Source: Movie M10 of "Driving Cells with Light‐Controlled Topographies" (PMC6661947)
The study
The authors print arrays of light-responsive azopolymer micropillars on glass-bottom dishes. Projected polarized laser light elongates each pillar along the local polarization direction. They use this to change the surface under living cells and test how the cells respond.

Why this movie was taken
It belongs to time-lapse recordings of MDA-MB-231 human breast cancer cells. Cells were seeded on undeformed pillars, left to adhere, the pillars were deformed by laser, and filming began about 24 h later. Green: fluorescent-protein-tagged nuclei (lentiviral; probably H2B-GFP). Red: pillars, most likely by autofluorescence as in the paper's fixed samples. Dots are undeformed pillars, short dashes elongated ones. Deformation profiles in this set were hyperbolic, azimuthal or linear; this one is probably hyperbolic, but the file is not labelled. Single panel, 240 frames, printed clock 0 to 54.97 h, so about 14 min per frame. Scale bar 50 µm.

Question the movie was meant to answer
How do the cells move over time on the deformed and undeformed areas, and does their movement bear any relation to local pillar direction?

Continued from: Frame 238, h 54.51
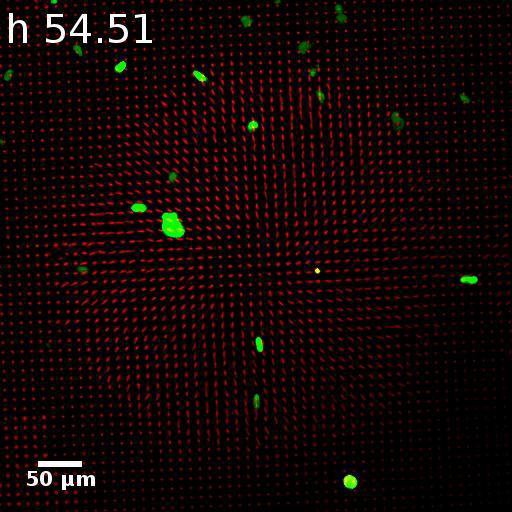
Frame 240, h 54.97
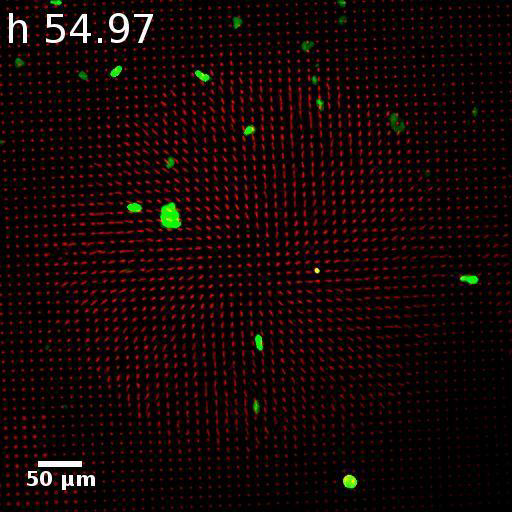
The cells end the recording still shuttling along the local pillars, with mostly short moves. The left-rim daughter creeps about 5 µm back outward, and an upper-right nucleus moves about 9 µm inward along near-vertical pillars. The bottom pair edges apart along one axis. The dim left cell turns inward and may run about 40 µm, if the very faint final body is the same cell.

The right-rim nucleus briefly pinches into a narrow-necked, two-part shape, then is whole again in place, so a two-part nucleus without prior condensation need not mean division. The top nucleus re-elongates, then shortens and tilts, making my suggestion of mitotic rounding unlikely.

The lobed cell pauses, then shifts about 10 µm obliquely to its pillars, behind its departing neighbour.

Overall, pillars bias the axis of migration but not its direction. Pooled over the recording, about two thirds of steps on well-elongated pillars lie within 30° of them, against the one third expected by chance and found on round pillars, while inward and outward steps are about equal. The short central pillars loosen that bias, and contact may too. Cells on round pillars remain equally motile.

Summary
MDA-MB-231 cells crawl singly and reverse often. Known mechanism: actin pushes the front, integrins grip, and actomyosin pulls the nucleus along. Here elongated pillars probably favour adhesion and traction along their axis without setting front from rear.

From h 0 to 6.90, sparse cells on both surfaces prove motile, and several patch cells already run along local pillars both ways. Cells divide near h 13.1, 24.6, probably 34 (lower left) and 44.4; the last is a daughter of the first, giving a cycle of about 31 h. Sister nuclei may stay pressed together for hours before migrating along the pillars. Between h 27 and 43, cells shuttle inward and outward, enter and leave the patch, and turn as the pillars beneath them turn. Meetings end variably: slowing, passing (h 8.7) or separation. At h 48.53 three cells converge on the centre; by h 50.14 two have turned back. Shuttling continues to h 54.97. The left-rim change near h 53.36 was a fast move or a stretched nucleus, not division.

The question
Yes: movement follows local pillar direction, as an axis. The pillars are radial, not hyperbolic. Between 100 and 200 µm from the centre, 68% of steps lie within 30° of the local pillars, against 33% by chance; beyond 250 µm, on round pillars, 34% do. Elongated nuclei align to the same degree, and alignment rises with pillar elongation. Inward and outward steps are about equal (52 and 48%), and mean speed is about 30 µm/h on both surfaces. Companion recordings with azimuthal, hyperbolic and linear pillars give 58 to 71% on their well-elongated pillars, each along its own pattern, so a shared drift or fixed bias does not explain it.

Guidance is incomplete: cells cross pillars at h 13.80, 41.63 and 54.51. Protrusions are unseen, focus drifts, and identities can be lost when nuclei touch.

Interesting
1. The large lobed nucleus lengthens before some reversals, then shortens (h 32.43 to 34.50; right-rim nucleus, h 37.03), but not before all of them. Opposing adhesions may hold the cell under tension until one end releases. Moderately sure of these sequences, less of the cause. Test: image paxillin and myosin, then inhibit ROCK or cut one end by laser.

2. The largest nuclei, mainly the lobed one, follow pillars least: about 50% of their steps on the patch lie within 30°, against 64 to 79% for smaller nuclei. It may be a polyploid or multinucleate cell spanning many pillars and averaging their cue. Low confidence: essentially one cell. Test: label membranes, measure DNA content, and compare guidance with spread area.

3. Two cells nearly stop for 2 to 3 h before their chromatin condenses (h 10 to 13, h 22 to 24.4), but a third ran about 55 µm inward some 3 h before dividing and paused only about an hour. In other cells adhesions disassemble hours before mitosis [PMC6122981], and guided MDA-MB-231 cells are faster and more persistent in G1 than in S/G2 [PMC5997297]. Spindles need not follow the pillars (h 44.4), yet sisters later line up with them. Moderately sure of the timing, less of the cause. Test: combine FUCCI, adhesion and spindle markers on both surfaces.

